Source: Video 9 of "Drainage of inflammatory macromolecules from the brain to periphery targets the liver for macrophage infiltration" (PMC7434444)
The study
The authors microinject bacterial lipopolysaccharide (LPS) into the brain tectum of living zebrafish larvae, image immune cells in the body, especially in and around the liver, and test which cells and signals are involved in any response there.

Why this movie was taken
It shows the normal situation, for comparison with larvae given LPS in the brain. The larva is a double transgenic at 4 days post-fertilization: mpeg1:GFP marks macrophages (green) and lyz:mCherry marks neutrophils (red). The caption says "normally" and mentions no injection. It is one panel, a 3D view of a 33 µm confocal z-stack of the region surrounding the liver, taken with a 40x objective. The liver has no marker or label. The caption gives one stack every 2 min for about 1 h; the printed clock runs from 0:00:00 to 1:07:58. The file has more distinct frames than that interval would give, and the reason is not stated. The box edges carry a scale in µm, with a 100 µm tick.

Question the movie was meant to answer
How do macrophages and neutrophils near the liver behave, and what is their spatial relation to each other over time, in a normal larva?

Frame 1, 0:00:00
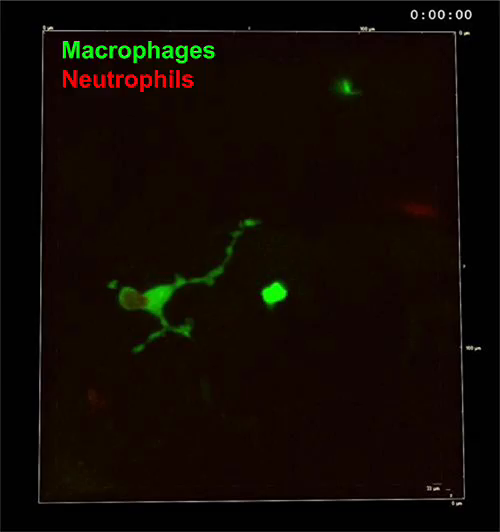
Around the larval liver, two kinds of innate phagocyte keep watch. Macrophages (mpeg1:GFP) typically sample tissue with slow, changing processes and clear debris, while neutrophils (lyz:mCherry) usually patrol or circulate and gather where damage or microbial signals call them. In this larva, with no injection mentioned, the movie tests how often the two meet and whether they stay together, the baseline against which a liver response to LPS in the brain can be judged.

At the start the phagocytes are few and scattered. One macrophage is extended, probably probing the tissue: its beaded main process reaches about 35 µm from the body, and a shorter branched arm points the other way. A second macrophage is compact, about 8 µm across and smooth-edged, so it may be resting, newly arrived or rounded up; another lies farther off. The only clear neutrophil is dim and elongated, roughly 50 µm from the compact macrophage, with a fainter possible one below the branched cell. No separate neutrophil is touching a macrophage, so there is no cluster. The branched macrophage does hold a rounded region with weak mCherry signal. That could be engulfed neutrophil material, but autofluorescent cargo or a neutrophil overlapping in depth would look similar.

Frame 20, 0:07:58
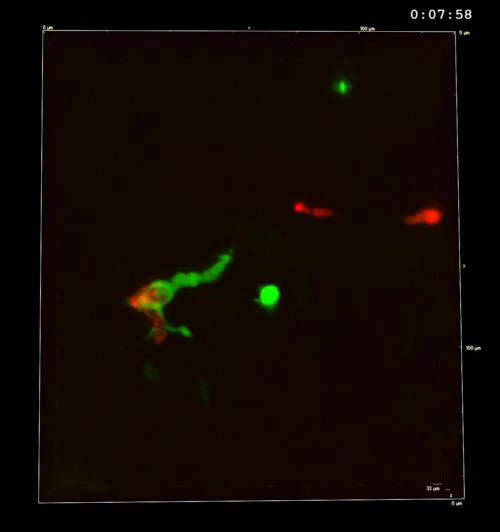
A neutrophil has come into apparent contact with the branched macrophage, so the two cell types can meet near the liver without any injection being mentioned. It shows up beside the macrophage's lower arm at about 6 min, and two minutes later its lobed body lies along that arm and over the cell body, a shift of roughly 15 µm that fits amoeboid crawling. It is probably crawling over the macrophage, though separation in depth is possible and engulfment is not shown.

The macrophage began remodelling earlier: its long process was already shortening by 4 min, and is now about 20 µm and thicker, as if cytoplasm is being drawn back. Visible contact therefore did not start the retraction. The weak mCherry region also predates this neutrophil, which favours cargo over this cell overlapping.

Two other neutrophils are elongated and apart from any macrophage. The compact macrophage stays put but puts out short protrusions, so it is not inert.

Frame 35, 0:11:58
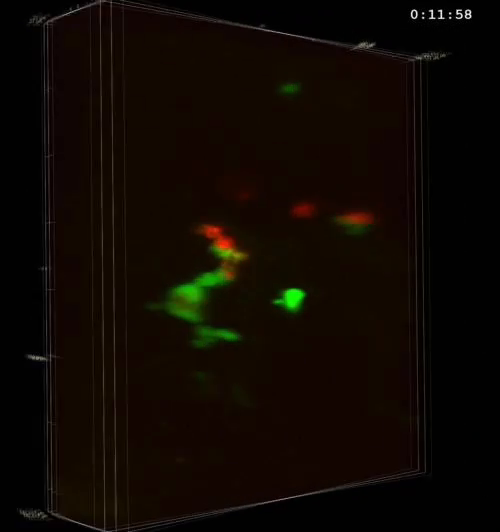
The neutrophil has travelled along the branched macrophage instead of stopping or being engulfed. By about 10 min it has left the cell body and lies along the main process, and by 12 min it is draped around the tip with its front extending beyond. That is roughly 15 µm per 2 min, a speed typical of amoeboid crawling. It still meets the process when the volume is viewed obliquely, so separation in depth is now less likely. Probably it is using the macrophage as a substrate, or both cells follow the same tissue path.

The weak mCherry region stays in the macrophage body after the neutrophil leaves, which strengthens the case for older cargo or autofluorescence. The process has stopped shortening and its tip has sprouted small branches, so the macrophage is probing again.

A faint macrophage now appears beside the neutrophil at the edge of the region, a possible second encounter. The compact macrophage extends a short process but stays in place.

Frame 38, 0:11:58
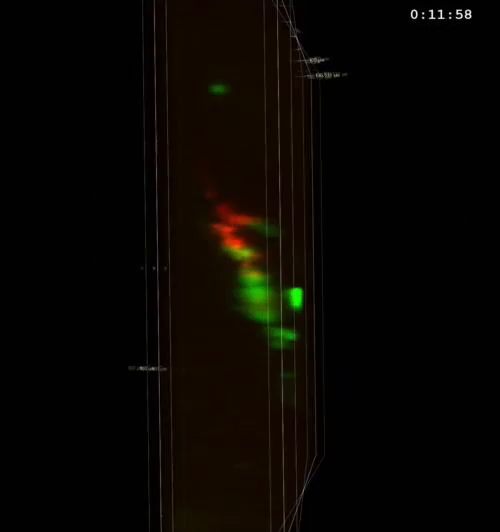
No biological time passes here: the clock holds at 0:11:58 while the same volume is turned nearly edge-on, so no cell has moved. The turn does test depth. The neutrophil still abuts the branched macrophage's process, with the two signals overlapping at its tip, which strengthens the case for real contact, within the limits of axial blur. The weak mCherry region also stays within the macrophage body, again favouring cargo or autofluorescence.

The second pair is less intimate than it looked: the neutrophil and faint macrophage are offset in depth and meet mainly at their edges, so they may be neighbours rather than engaged. The other neutrophils line up with the first only in projection.

The compact macrophage lies close to one face of the stack and looks flat there, so its small size may partly reflect truncation, weakening the earlier "rounded up" reading. Most cells follow a slanting band through depth, possibly a shared tissue surface, but the liver is unmarked.

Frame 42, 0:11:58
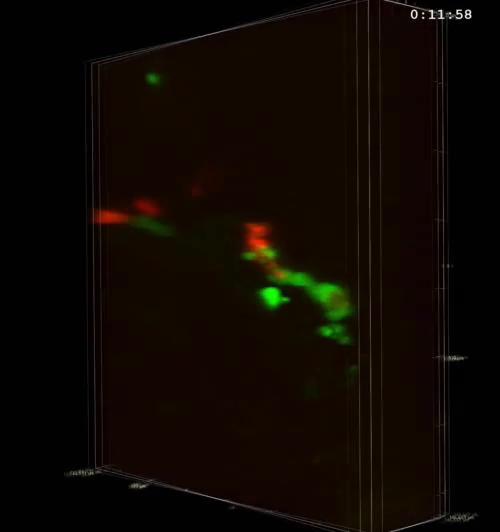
The clock still holds at 0:11:58, so no cell has moved; the continuing turn adds only spatial evidence. The neutrophil and branched macrophage stay together from every angle, which makes chance overlap unlikely. Their arrangement is also clearer: the neutrophil's narrow rear lies along the macrophage process, small macrophage branches flank its middle, and its lobed, brighter body extends beyond. This fits a cell crawling past and gripping the process, or being probed by it, better than engulfment, since most of the neutrophil lies outside the macrophage.

The compact macrophage crosses the branched one only in projection and separates from it as the view opens, so the two macrophages are neighbours without evident contact. It carries one short protrusion. The faint macrophage and its neutrophil meet roughly end to end, well away from the first pair, so contact there remains possible but unproven. Neutrophils are therefore dispersed, with no cluster around one macrophage.

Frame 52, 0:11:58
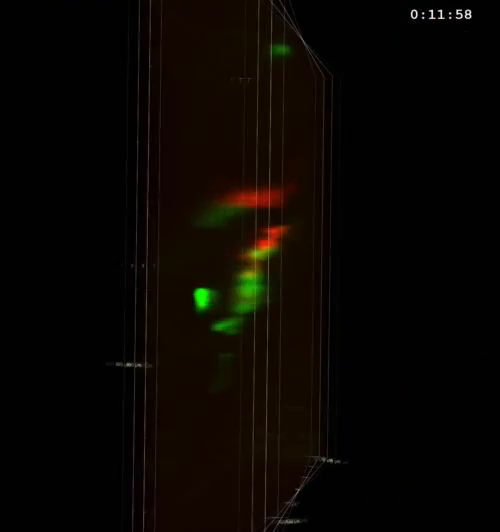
The clock still reads 0:11:58, so neither cell type has moved. The opposite side view again shows the neutrophil and branched macrophage in series: the neutrophil's rear overlaps the process, while its front continues the same slope through depth. Probably both follow one oblique tissue path, and the neutrophil's speed measured in the flat view may be an underestimate. Their blended signals here owe something to axial blur and do not show engulfment.

When the macrophage faces us, its weak mCherry region is ringed by brighter GFP. A compartment that partly excludes cytoplasmic GFP would look like this, which favours a phagosome with old cargo, though its contents remain unidentified.

The compact macrophage stands clear of the branched one in depth, so they are not touching. It keeps a flat, sharp side, so truncation by the stack remains plausible. The faint macrophage and its neutrophil stay edge to edge but offset, so contact there is still unproven.

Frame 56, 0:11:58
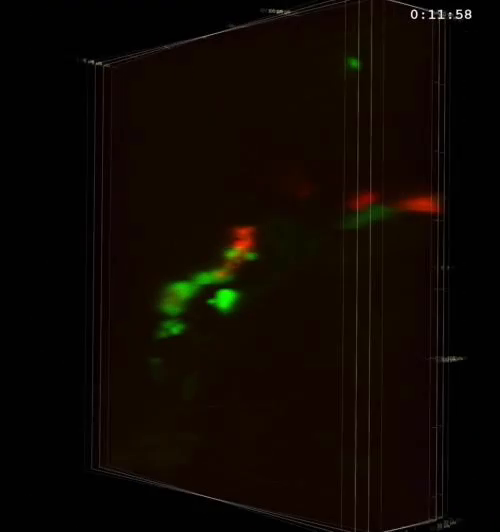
No cell has moved, since the clock still reads 0:11:58, but the wider view makes the neutrophils' spacing clearer. What looked edge-on like one long neutrophil above the faint macrophage separates into two cells. The inner one crosses the macrophage only in projection, since it slides relative to it as the view opens. The outer one, at the edge of the region, keeps its place near the macrophage's upper end, so it remains the likelier partner, though contact is unproven. A dimmer mCherry patch, possibly another neutrophil, lies apart from both. The neutrophils are therefore scattered, not queued or clustered.

The first pair still holds together: the neutrophil's narrow rear emerges from the branched macrophage's process between two small GFP-positive branches, with most of its body free. That again fits contact or probing better than engulfment. The compact macrophage's thin protrusion appears to point at its branched neighbour here, but the gap seen from the side argues against contact.

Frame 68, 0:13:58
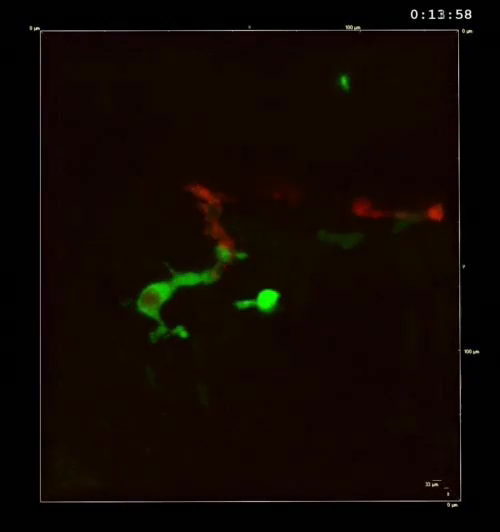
The neutrophil has let go of the branched macrophage and is crawling away. Its centre has advanced about 17 µm in 2 min, in keeping with its earlier speed, and its rear already lies about 5 to 6 µm beyond the process tip. The tail that still seems to run along the process here is left over from the 0:11:58 view mixed into this frame. The cell is about 17 µm long, as before, so it has come away whole, with no sign of a rear held or drawn out. The macrophage's freed tip is rounded into a knob with no obvious mCherry in it, which argues against nibbling. The macrophage also sends out a new fine protrusion, while its weak mCherry region persists.

A thin mCherry strand now joins the two mCherry bodies near the faint macrophage. My earlier reading of two separate neutrophils is therefore uncertain: this could be one stretched cell or two touching. The faint macrophage lies about 22 µm from its last position, away from the outer neutrophil, so either it moved quickly or a different cell came into view. The compact macrophage lengthens its protrusion slightly without moving.

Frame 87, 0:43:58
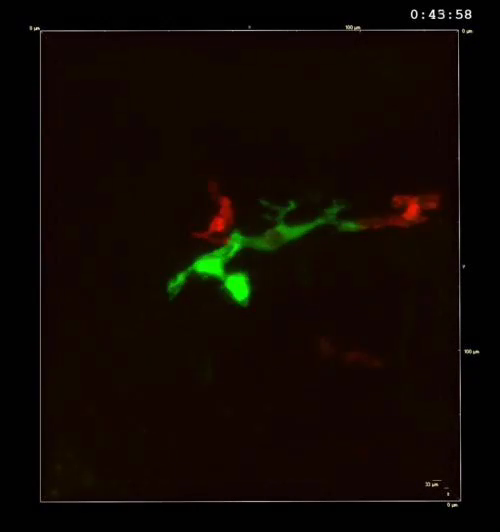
The macrophages and neutrophils keep meeting and parting, and one visit retraces the first in reverse. A second neutrophil appears near the departed one at 18 to 20 min, and one of the two, probably the first turning back, reaches the branched macrophage's tip at 24 min. It lies along the process at 26 and against the far side of the body at 28, moving about 16 µm per 2 min, then hangs off the rear at 30 and is free by 32. The weak mCherry region does not brighten, so uptake is not shown. Another neutrophil arrives at 38 min, touches the branched macrophage at 40 and is still there at 44, where the two macrophages overlap. A further neutrophil lies about 12 µm beyond the leading process; the strand joining them here comes from mixing with the next time point.

The branched macrophage also migrates. Its body shifts little until 26 to 28 min, then travels about 35 µm by 44, probably pulled by the processes it extends ahead. The start coincides with the neutrophil leaving its rear, but one case cannot show cause. The weak mCherry region travels with it, strong support for internal cargo.

The compact macrophage spreads mainly from 22 to 26 min, when its bright area more than doubles, so it was not quiescent; two bright bodies stand apart at 32 to 34 min and could be two cells. The two mCherry bodies I thought might be one stretched cell were clearly apart at 18 min, favouring two neutrophils.

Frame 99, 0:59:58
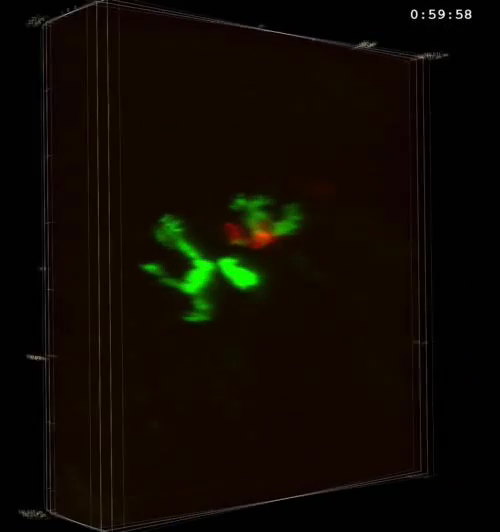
The branched macrophage has nearly stopped migrating, and one neutrophil lingers beside it instead of passing through. This is the cell that was touching the macrophages at 44 min. It draws a few µm away at 46, reaches a side branch at 50 to 52 and the rear process at 56, and by 60 has crawled roughly 11 µm onto the cell body. Its successive steps are mostly short, so it can be followed as one cell, and between 44 and 58 min it stays within about 10 to 15 µm of where it began. It remains on the macrophage as the volume turns at 0:59:58, supporting real contact, but its bent body is partly outside, so engulfment is not shown. It now masks the weak mCherry region, visible until 58 min.

The other neutrophil behaves differently: it meets the leading process end to end at 46 min, lies along its tip at 50, is leaving at 52 and is gone by 54. The macrophage body meanwhile shifts only about 6 µm in 16 min.

The branched macrophage's thin link to its bright neighbour, still present at 56 min, is lost by 58, probably as its rear process retracts. The bright neighbour spreads several arms, probably probing. Its two bodies are joined by a neck at 54, narrow to a fine junction at 56 and show a gap by 58, favouring two cells in changing contact; a late division or a fine bridge remains possible.

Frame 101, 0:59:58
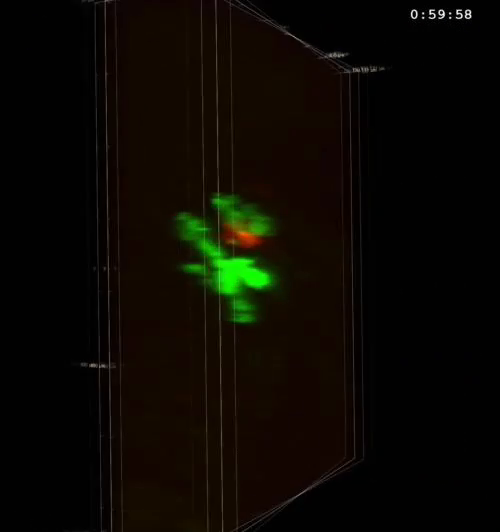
No cell has moved, because the clock holds at 0:59:58 while the volume turns toward its edge; what changes is the evidence for contact. The neutrophil keeps its place along one flank of the branched macrophage at every angle, so they are probably touching. Most of its mCherry signal lies outside the GFP, and a small GFP-positive patch sits against its underside, perhaps a macrophage process probing or holding it. This fits adhesion better than engulfment, although axial blur could hide partial uptake where the signals mix.

The bright neighbour's two bodies now merge only in projection. Their gap in the more open view still favours two closely apposed macrophages, but a fine bridge cannot be excluded. A dark gap also persists between this pair and the branched macrophage, supporting the loss of their earlier link. Another faint mCherry patch, possibly a neutrophil, was clearly apart in the open view, so neutrophils are not gathering here.

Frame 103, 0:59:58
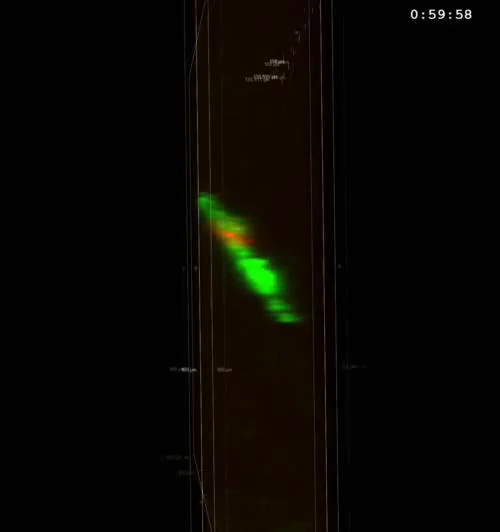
No cell has moved, since the clock still holds at 0:59:58, but the edge-on view shows that the macrophages and neutrophil share one thin layer of tissue. The branched macrophage, the neutrophil and the bright macrophage pair, with its arms, fall along a single slanting band roughly 10 µm thick that crosses most of the stack's depth. This strengthens the earlier idea of a common oblique surface, perhaps the liver's covering or a vessel wall, though neither is marked. Confinement to such a layer would make neutrophil-macrophage encounters likely without any attraction between the cells.

The neutrophil lies within this layer, against the branched macrophage's flank, so "crawled onto the cell body" is probably better read as crawling alongside it. Its mixed signal here comes from overlap and axial blur, so it does not show engulfment. The gap to the bright pair closes only in projection and gives no evidence of a renewed link.

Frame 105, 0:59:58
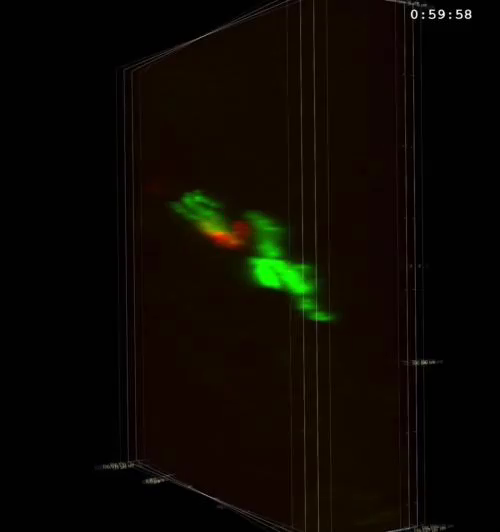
The clock still holds at 0:59:58, so no cell has moved, but the turn to the opposite side shows that the neutrophil bridges much of the space between the two macrophage groups. Its brighter part stays along the flank of the branched macrophage at every angle, again supporting contact. A dimmer, rounded mCherry lobe bends away, free of GFP, toward an arm of the bright pair. It is probably the front or rear of the same bent neutrophil, though a second one behind it is possible. With so much mCherry outside the macrophage, complete engulfment is unlikely.

The lobe and the arm overlapped partway through the turn but now sit side by side, so contact there is unproven. The bright pair shows a faint seam between its bodies, consistent with two apposed macrophages. The slanting band opens into cells spread across a tilted layer, as expected if they share a tissue surface. The other faint mCherry patch remains apart, so there is still no neutrophil cluster.

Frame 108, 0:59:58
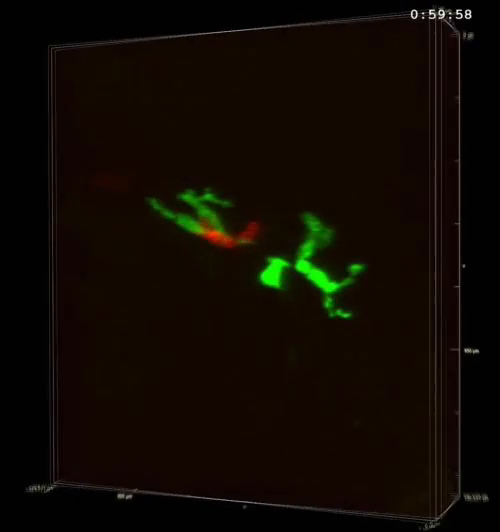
No cell has moved, since the clock still holds at 0:59:58, but the opening view shows which macrophage is doing the probing. All the arms of the bright pair, including one with a swollen tip, belong to one cell; its wedge-shaped partner has almost none. A dark gap narrows to about 2 µm where their corners face each other, so they look like two closely apposed macrophages in different states, although a fine bridge could be too dim to see.

The neutrophil still lies along the flank of the branched macrophage, and a thin GFP-positive strip follows its underside to the bend, probably a macrophage process in contact with it. Its free lobe now stands at least 10 µm clear of the bright cell's arm, so my earlier description of it as bridging the two groups was partly a projection effect. The contact therefore involves one macrophage, and the faint, elongated mCherry patch remains apart, leaving no neutrophil cluster.

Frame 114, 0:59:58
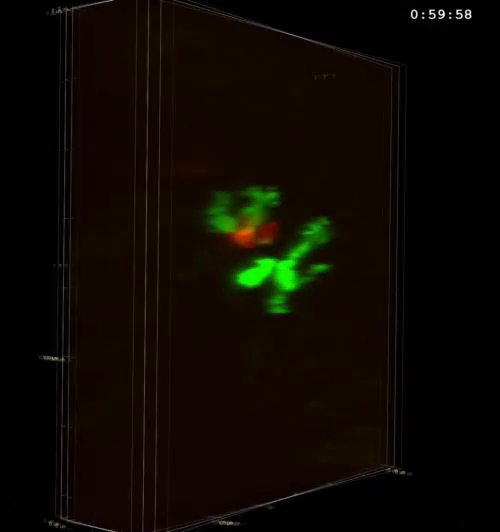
No cell has moved, since the clock still holds at 0:59:58, but the turn through a nearly face-on view shows more clearly where the neutrophil sits on the branched macrophage. The macrophage's two main processes diverge from a fork, and the neutrophil lies against its base. A dimmer, rounded mCherry region sits within the fork, bordered by GFP and just next to the brighter neutrophil. It is probably the old cargo, so the neutrophil may not fully mask it as I said earlier, though the neutrophil's own end overlapping the macrophage could look the same.

The free lobe now looks almost separate from the rest of the neutrophil, with the GFP-positive strip at its base, so a second neutrophil remains possible.

Seen face-on, the two bright macrophages stand about 3 µm apart with no visible bridge, strengthening the two-cell reading; they merge later only in projection.

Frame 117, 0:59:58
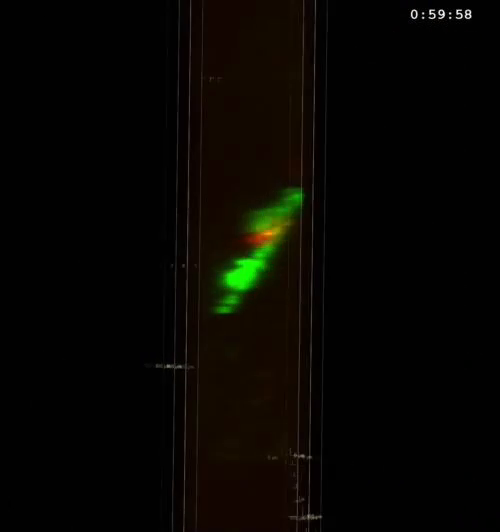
No cell has moved, since the clock still holds at 0:59:58, but this second edge-on view again places the macrophages and neutrophil in one slanting layer about 10 µm thick. That supports a shared tissue surface, still unidentified, on which neutrophils would meet macrophages often even without attraction.

The neutrophil spans roughly 15 µm in depth. Its brighter part lies against the branched macrophage's base, while one dim end projects a few µm beyond the layer, so "within this layer" was slightly too strict, although axial blur exaggerates such an end. Its mixed signal is no evidence of engulfment: the bright macrophage's long arm, clear of it in the open view, now falls behind it.

The branched macrophage's upper process reaches the stack's face, and the faint mCherry patch lies near the same face. Both may continue outside the imaged volume, so that possible neutrophil could look dim because it is only partly captured.

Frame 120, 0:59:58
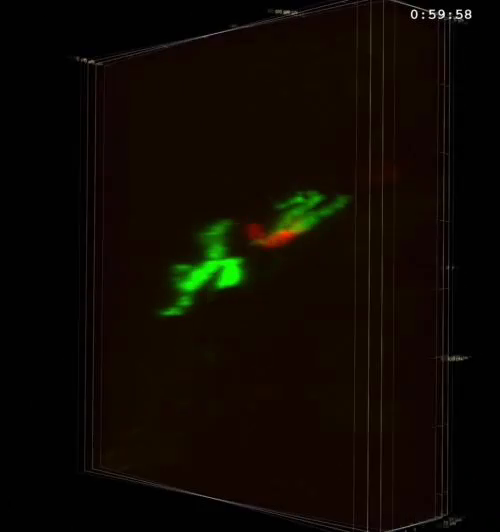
No cell has moved, since the clock still holds at 0:59:58, but the opening view again shows a neutrophil held along part of its length with one end free. Its brighter part stays against the base of the branched macrophage, where the fork reappears as two processes, the upper one with smaller branches of its own. A GFP-positive tip again marks the bend, which fits a macrophage process probing or anchoring the neutrophil there. The dim lobe beyond the bend is probably the end that stuck out of the tissue layer edge-on. It could be a lifted front or rear, or still a second neutrophil.

The bright macrophage's arm overlaps this lobe only briefly before separating, so it is not a second partner. The bright pair seems joined at one corner here, but the gap seen face-on makes this probably projection. The faint mCherry patch remains apart, so the neutrophils are still not clustered.

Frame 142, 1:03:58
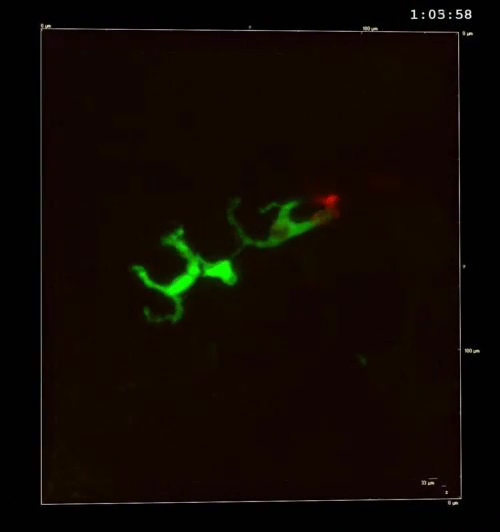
The neutrophil crawls along the branched macrophage to the tip of a process, then lingers there. It covers about 17 µm in the first 2 min, moving away from the bright pair, but then shifts only a few µm and bends around the tip. Its dimmer, rounded part mixes with GFP there, so the macrophage may be holding it, or it may be turning around the tip; engulfment is not shown. As it leaves the body, the weak mCherry region reappears beside the fork, confirming that this signal does not belong to the visiting neutrophil and favouring old cargo.

At the opposite end, the macrophage extends a branched process, where the GFP strip under the neutrophil had been. A fine thread from it now reaches the wedge-shaped bright macrophage, so the link I called lost has probably re-formed. The wedge cell also stretches a corner to its armed partner, nearly closing their gap. The macrophages thus form a loose, changing chain, while the faint possible neutrophil stays apart.

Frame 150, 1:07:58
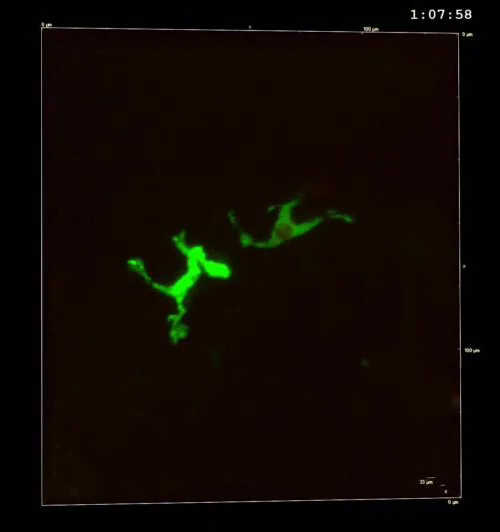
The neutrophil leaves the branched macrophage without being engulfed, ending a stay of about 26 min beside these macrophages. By 1:05:58 its dimmer end has pulled off the process tip, leaving a gap of about 4 µm, and by 1:07:58 only a faint mCherry smear remains nearby. It probably crawled out of the imaged depth, since it dimmed before disappearing. The macrophage gains no obvious new mCherry, so the old, weak region is still best read as earlier cargo. After the separation, its freed tip extends about 5 µm as a thin process, resuming its probing.

The fine thread to the wedge-shaped macrophage is lost by 1:07:58, and a small knob at its base suggests retraction, so that link was transient. The wedge now joins its armed partner broadly: closer apposition is likely, but a single cell is again possible. The partner swings its curled arm outward and ends it in a ruffled, looped tip. In this larva, some neutrophils pass quickly and one lingers, but no neutrophil cluster builds up.

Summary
Around the liver of this normal larva, a few macrophages probe the tissue while neutrophils crawl through, touch them and leave, some quickly and one slowly. At 0:00:00 no separate neutrophil touches a macrophage. Between about 0:06 and 0:12 one crawls along the branched macrophage at roughly 15 µm per 2 min, and it is free by 0:14. From 0:24 to 0:30 a neutrophil, probably the same one turning back, runs over the macrophage in the opposite direction at a similar speed. That speed, about 7 to 8 µm per minute, exceeds the mean of 4.1 reported for neutrophils on the uninjured larval heart (PMC7604347). A different neutrophil touches the leading process from 0:46 to about 0:50 and is gone by 0:54. Another arrives at 0:38, stays beside the two macrophage groups with intermittent contact, crawls over the branched one from about 0:56 to 1:04, separates by 1:06 and has faded by 1:07:58, probably by leaving the imaged depth. No engulfment is seen.

The macrophages change too. The branched one's body stays nearly still until about 0:26 to 0:28, travels about 35 to 40 µm by 0:46, then largely stops. The compact one spreads mainly from 0:22 to 0:26 into a bright, many-armed form, probably two apposed cells. Edge-on views place the cells in a thin slanting layer, which could bring them together without attraction. This probably represents routine surveillance.

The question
The movie answers this partly. Macrophages extend and retract processes and sometimes migrate, while neutrophils generally move faster. Contacts recur: two passages over the branched macrophage lasted about 6 min each, but one neutrophil stayed near for about 26 min, so lingering as well as passing belongs to this baseline. No neutrophil cluster builds up. The frames from 0:06 to 0:14, 0:24 to 0:32 and 0:38 to 1:07:58 show encounters and departures; the turned views at 0:11:58 and 0:59:58 support real contact, within the limits of axial blur. At 1:07:58 the macrophages remain and no clear neutrophil is near them. The liver is unmarked, so cells cannot be placed inside or outside it. One larva with few cells, sampled every 2 min, cannot establish a typical contact rate or show whether attraction drives meetings, and neutrophil identity between visits is an inference. Several frames mix two neighbouring time points, so apparent tails, forks and strands in them are not cell shapes.

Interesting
1. The branched macrophage carries a weak mCherry region from 0:00:00 to 1:07:58, including during migration, and it does not clearly brighten after neutrophil visits. It is very probably internal; I am only moderately confident that it is neutrophil material, because autofluorescence is possible. Imaging mpeg1:GFP larvae without lyz:mCherry, spectral imaging and a phagosome or lysosome marker would test this.

2. The compact macrophage becomes a many-armed cell with a wedge-shaped partner. Spreading is clear, although early truncation by the stack may exaggerate it. Two cells are likely but unproven: two bodies already stand apart at 0:32 to 0:34, which counts against a late division, but the gap that opens by 0:58 closes by 1:07:58. An earlier division, arrival of a second cell or one constricted cell could explain this. Nuclear and membrane markers, deeper stacks and faster imaging would distinguish them.

3. One neutrophil stays beside the macrophages from 0:38 to about 1:05, while others cross in minutes. It may be held by adhesion to the macrophages or the shared surface, or simply be slow; the movie cannot say. Fine threads link the branched and wedge macrophages before 0:58 and again at about 1:04, so macrophage contacts are also transient. Longer, faster imaging with macrophages removed would test whether they retain the neutrophil, and mosaic two-colour macrophage membranes would show whether the threads are real contacts.

